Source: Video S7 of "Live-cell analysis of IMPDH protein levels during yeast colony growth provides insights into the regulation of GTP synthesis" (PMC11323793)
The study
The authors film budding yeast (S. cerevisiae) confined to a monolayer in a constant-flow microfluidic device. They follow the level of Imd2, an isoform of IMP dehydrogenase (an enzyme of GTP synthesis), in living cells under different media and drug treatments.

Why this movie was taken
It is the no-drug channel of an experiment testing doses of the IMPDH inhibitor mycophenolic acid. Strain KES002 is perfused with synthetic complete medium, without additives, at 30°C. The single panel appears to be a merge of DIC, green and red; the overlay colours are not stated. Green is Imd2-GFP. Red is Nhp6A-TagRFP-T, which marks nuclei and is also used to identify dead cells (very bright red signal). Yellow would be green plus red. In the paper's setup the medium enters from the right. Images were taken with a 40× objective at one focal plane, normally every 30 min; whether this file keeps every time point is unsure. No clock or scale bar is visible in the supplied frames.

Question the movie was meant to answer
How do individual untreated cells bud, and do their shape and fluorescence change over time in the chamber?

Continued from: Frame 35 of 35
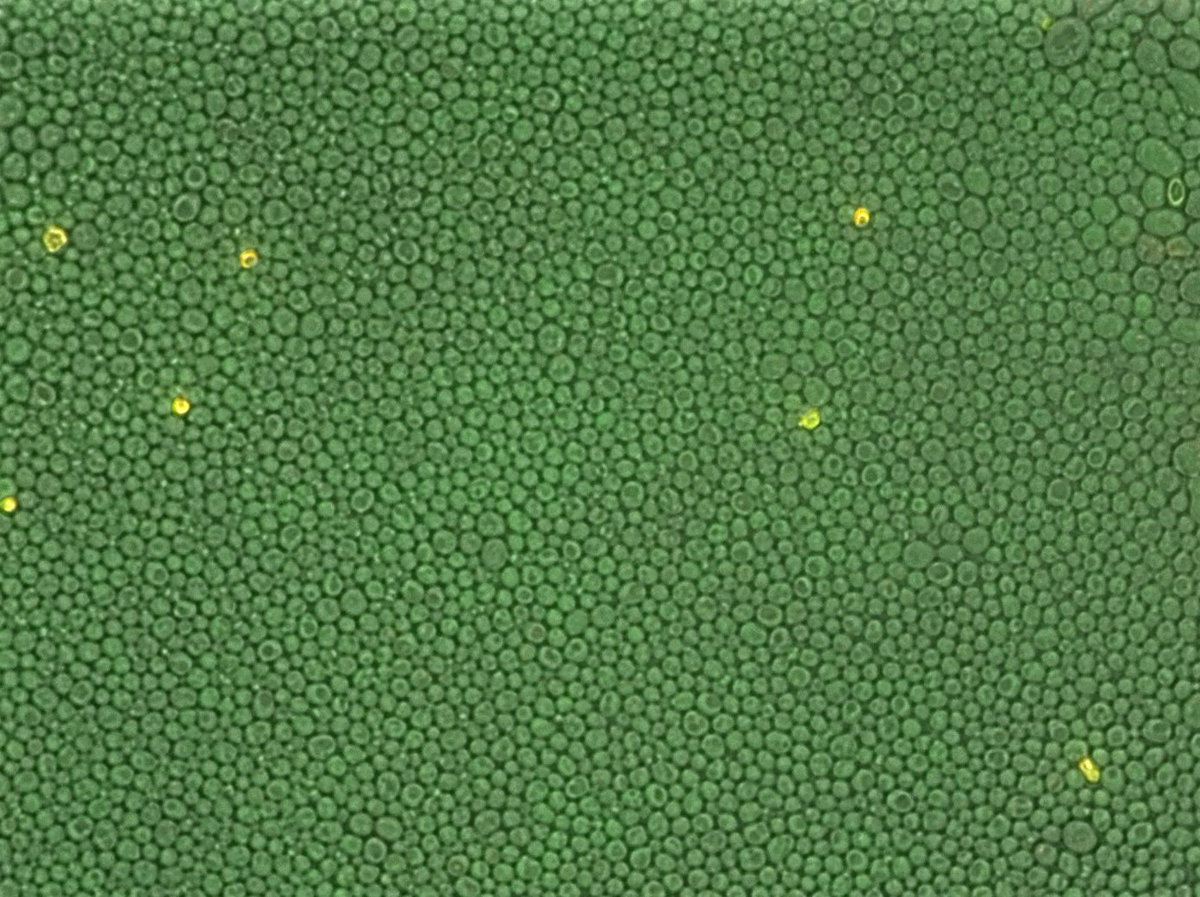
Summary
Untreated yeast keep budding, so their GTP supply is evidently sufficient, and one layer of cells grows until it fills the chamber. Hours assume all 30-min time points were kept. A pair becoming about ten cells by frame 10 (4.5 h), counting buds, gives a doubling of roughly 2 h; covered area doubles about every 2.2 h to frame 20, seeding included.

Sparse founders bud out of step at frame 1. By frame 15 (7 h) local division, probably with seeding by flow, has spread clones across the field, and an upstream crowd is merging. By frame 25 (12 h) it is a sheet advancing downstream, probably pushed by division throughout. At frame 29 (14 h) one pocket remains; it seals near frame 31 (15 h). Growth then continues but is relieved backward, toward the inlet, through frame 35 (17 h).

A few cells die without drug, shrinking into bodies bright in both channels. Living cells show no clear Imd2-GFP induction.

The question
The movie answers budding clearly and shape and fluorescence only partly. Untreated cells repeatedly form and release buds (frames 1–15), and edge cells and clones still bud at frames 25–29; later budding is inferred from movement because packing hides small buds. Isolated cells stay round to oval. Packed cells become more polygonal, and by frames 34–35 their spacing is roughly a tenth smaller than at frame 25, though focus may contribute.

Isolated cells and small clones show no sustained Imd2-GFP rise above the surrounding medium while open space remains; measured the same way, cells in a mycophenolic acid movie of this strain rise several-fold. The overlay over the sheet strengthens from frame 15 to 34, but engulfed clones and the gaps between cells brighten together and haze extends beyond the sheet's edge, so out-of-focus light probably explains much of it. A modest rise in packed cells cannot be excluded: in a longer untreated movie the overlay keeps rising modestly after the field fills. Pressure can also concentrate GFP without induction (PMC11809470). Nhp6A-TagRFP-T nuclei are mostly unresolved; bright dead cells are clear from frame 13 onward.

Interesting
Cells in the packed sheet reverse direction once space closes, with upstream corpses moving against the medium flow from frame 31, some by several cell widths per frame. Growth pressure probably relieves itself toward the inlet. I am fairly confident of the movement, less of the cause. Particle tracking with pressure sensing, at several flow rates, would test it.

Dying cells often pass through a pale ring stage before condensing, and older corpses gain Nhp6A-TagRFP-T channel signal relative to the GFP channel (frames 25–35). This could reflect membrane failure, then autofluorescence or differing loss of the two reporters. The sequence is clear, its chemistry is not. Propidium iodide and an unlabelled strain would separate these.

Packed cells are more closely spaced at frame 35 than at frame 25, while some very large cells persist upstream, at least two staying fixed as neighbours slide past. Confinement or local nutrient limitation might reduce size at division, and the large cells may be old or arrested. I have low confidence because focus changes. Segmenting z-stacks, staining bud scars and varying medium supply would test this.

